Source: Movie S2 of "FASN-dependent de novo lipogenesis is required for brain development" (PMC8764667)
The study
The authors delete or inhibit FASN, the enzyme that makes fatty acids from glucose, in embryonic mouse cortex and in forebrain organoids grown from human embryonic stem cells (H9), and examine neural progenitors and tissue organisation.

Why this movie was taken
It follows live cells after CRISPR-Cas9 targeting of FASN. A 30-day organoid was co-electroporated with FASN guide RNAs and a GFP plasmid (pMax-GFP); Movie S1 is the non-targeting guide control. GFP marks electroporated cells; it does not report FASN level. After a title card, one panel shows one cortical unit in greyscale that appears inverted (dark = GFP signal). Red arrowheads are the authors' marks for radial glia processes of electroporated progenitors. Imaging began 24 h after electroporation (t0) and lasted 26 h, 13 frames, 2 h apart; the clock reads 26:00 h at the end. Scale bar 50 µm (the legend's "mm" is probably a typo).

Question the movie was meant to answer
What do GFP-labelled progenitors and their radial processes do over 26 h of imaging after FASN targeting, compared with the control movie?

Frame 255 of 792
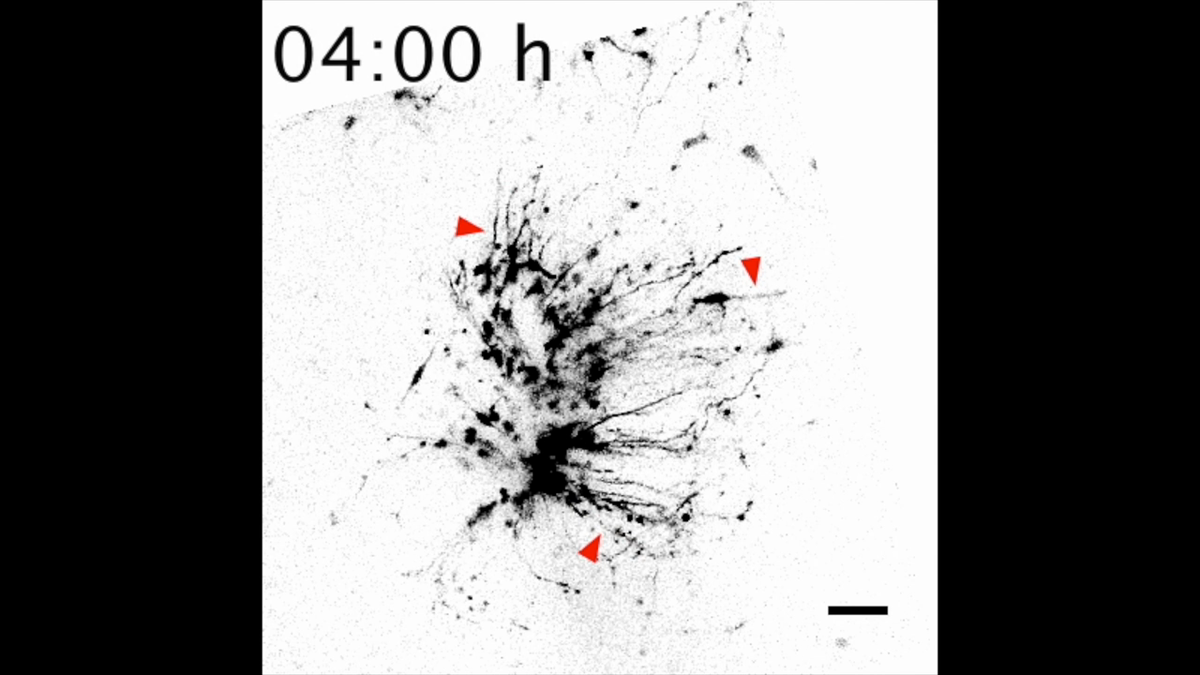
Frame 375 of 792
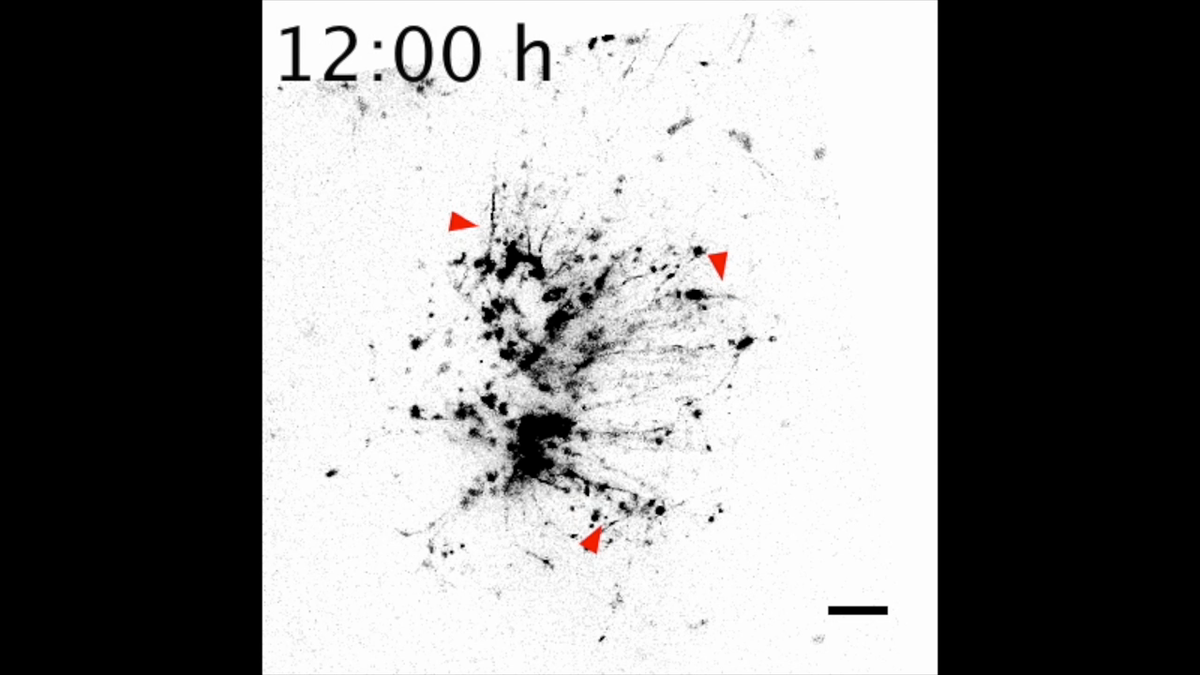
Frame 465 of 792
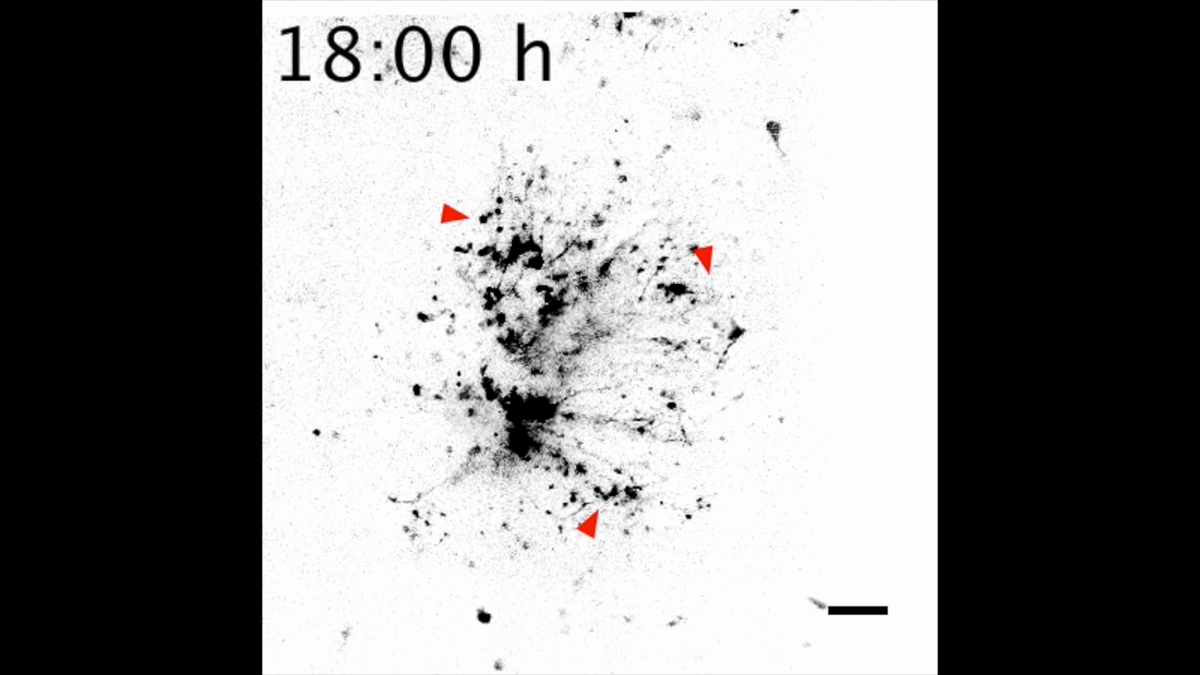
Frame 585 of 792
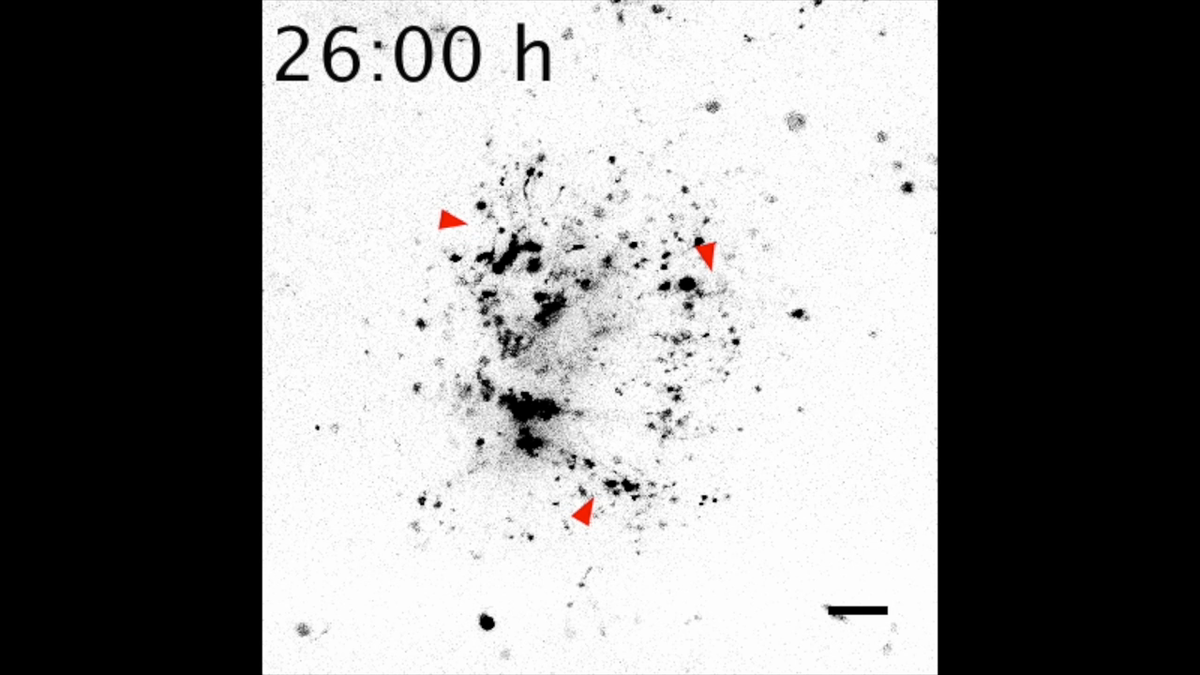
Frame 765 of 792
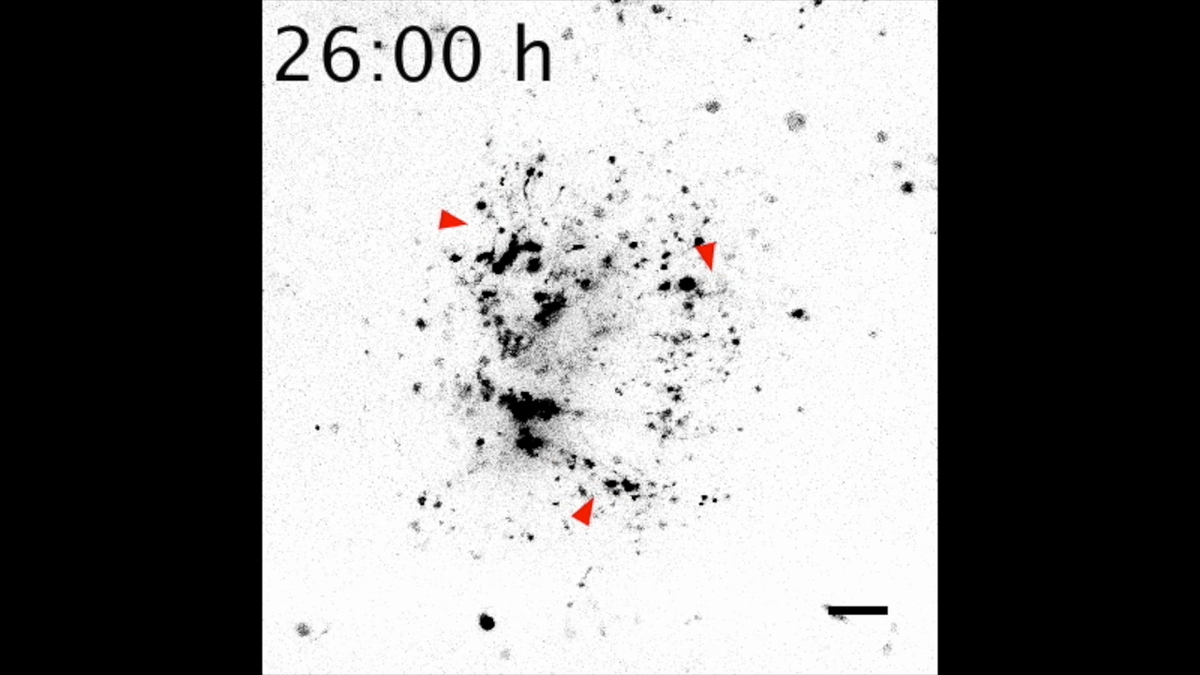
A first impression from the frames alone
Fibres clear in their middle stretches and leave beads in a shared arc across many neighbouring fibres. Seen: the stretch next to the somata empties. Beads remain at a similar distance outward in several neighbouring fibres, roughly level with the rounded bipolar cell. Inference: if each fibre broke at random, debris should lie all along its path. A shared arc suggests a tissue boundary, such as the edge of the progenitor zone or an early neuronal layer, where fibres are anchored, wider or more varicose. Dying back from the tip would instead empty the outer ends first. Separate small cells already sitting in that layer could contribute some of the beads.

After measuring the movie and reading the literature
Fading brain-cell fibres leave an outer bead band
In one FASN-targeted brain organoid unit, the inner and middle stretches of neighbouring fibres fade late in the film while bright beads gather in a shared band further out (12 of 14 strips of the fan), though several beads were already-present spots and one organoid cannot tell us the cause.

What cannot be shown comes first. This is one fan in one organoid unit. The second FASN film was unavailable, no boundary marker or depth information exists, and two tests went against the idea: beads are not more clustered than early fibre material predicts (p = 0.15-0.22), and inner loss with outer gain is not unique to this fan.

Radial glia, the stem cells of the developing cortex, send long thin processes outward. In this FASN-targeted unit they disappear over a day. The first reader saw the middle stretches empty while beads stayed at a shared distance.

The contrast is real in the pixels. After registration, middle signal falls from 31.6 at 4 h to 13.4 at 26 h, and the band rises from 21.7 to 34.4. The middle falls in 14 of 14 row strips and the band rises in 11; their ratio rises in 12, and the largest late gain lies in the band in 9. Uniform fading cannot do this. The band was chosen after looking, so the p values flatter it.

The band is not simply debris left behind. Five of 22 spots trace to 4 h, nine are traceable for two frames or fewer, and some drifted inward. Other dots appear where short radial segments lay at 20-22 h. In two strips the outer signal fell early, as tip-first loss would predict. Lower-right fibres keep beads along their path.

The depth was already a local peak at 2-4 h, where several fibres ended or branched, but the peak was weak at 6-12 h and other fibres ran past it. I favour a mixture: thin shafts fade first, outer segments bead last, and pre-existing cells share the layer. That the beads are fragments, that the depth is a tissue boundary, and that FASN loss is the cause are untested. A focus change is not excluded.

In the control's upper fan, inner signal does not fall and no far band forms, but fibres are short, early registration is poor, and a small outer rise also occurs. None of three further FASN units in Fig. S4E shows a clear band, and one has beads along the whole fibre.

The paper reports and plots process collapse. Nearest opened work is wave-like fragmentation of injured axons; what is left as new is a shared bead depth across neighbouring radial fibres, in one unit.

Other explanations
1. Pre-existing or incoming cells and spots make most of the band (about 25%). For: 5 of 22 trace to 4 h, inward drift, four objects of 10-14 µm. Against: 9 of 22 have short tracks, and radial segments precede dots.

2. Focus or depth change (about 15%). For: one plane or projection with no z information, rotation and about 9% apparent size change, new dim cells late, and inner-loss/outer-gain in other wedges too. Against: gradual, steady ratio rise from 10 h. Needs z-stacks; not excluded.

3. Random breakage with beads where fibre material already was (about 5%). For: early-intensity null not beaten; beads along the path at lower right. Against: largest gain in the band in 9/14 strips.

4. Die-back from the tip (under 5% as the general mode). For: outer strip falls early in 2/14 strips; one long outer fibre lost (outer 14.5 to 4.2). Against: band persists in 11/14 strips.

5. Bleaching or display scaling alone (under 5%). Against: opposite trends. But noise rises late, so absolute band rise is less secure than the ratio.

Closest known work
Nearest opened: PMC549193, single-axon tracing of Wallerian degeneration: fragmentation travels as a wave, anterograde after transection, retrograde after crush. Same: direction of breakdown along a fibre. Differs: injured peripheral axons, single fibres. Left as new: a shared depth of surviving beads across neighbouring radial fibres, in one unit.

PMC8764667 (source, opened): collapse and counts of processes; no band.

PMC7822038 (review, opened at passages): swellings along radial glia basal processes and endfeet on the basal lamina; no degeneration in the passages read.

PMC9974137 (opened at passages): control mouse endfeet form one line at the pia; fixed tissue, endfoot position.

PMC4573935 and PMC9974232: search results only, not opened.

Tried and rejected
Tests the claim needs, and their state:
- Repeat in other FASN films: cannot be run, S4 unavailable.
- Boundary marker and z-stack: cannot be run.
- Per-fibre break points: not run; 2 h sampling and crowded fibres.
- Clustering beyond early fibre material: came out against (p = 0.15-0.22).
- Confined to one sector: came out against; other wedges show inner loss with outer gain at other radii.
- Control: run on one fan, weakly matched. Inner signal does not fall (90-190 degrees, first bins 68.1, 44.5 to 81.0, 62.6); a small outer rise (9.0 to 19.7 at r 75-90) also occurs.
- Bead conversion by round/elongated counts: elongated counts in the band already low at 4 h, so uninformative.
- Uniform bleaching and alignment artefact: not supported, though translation shifts were matched to the registered stack.

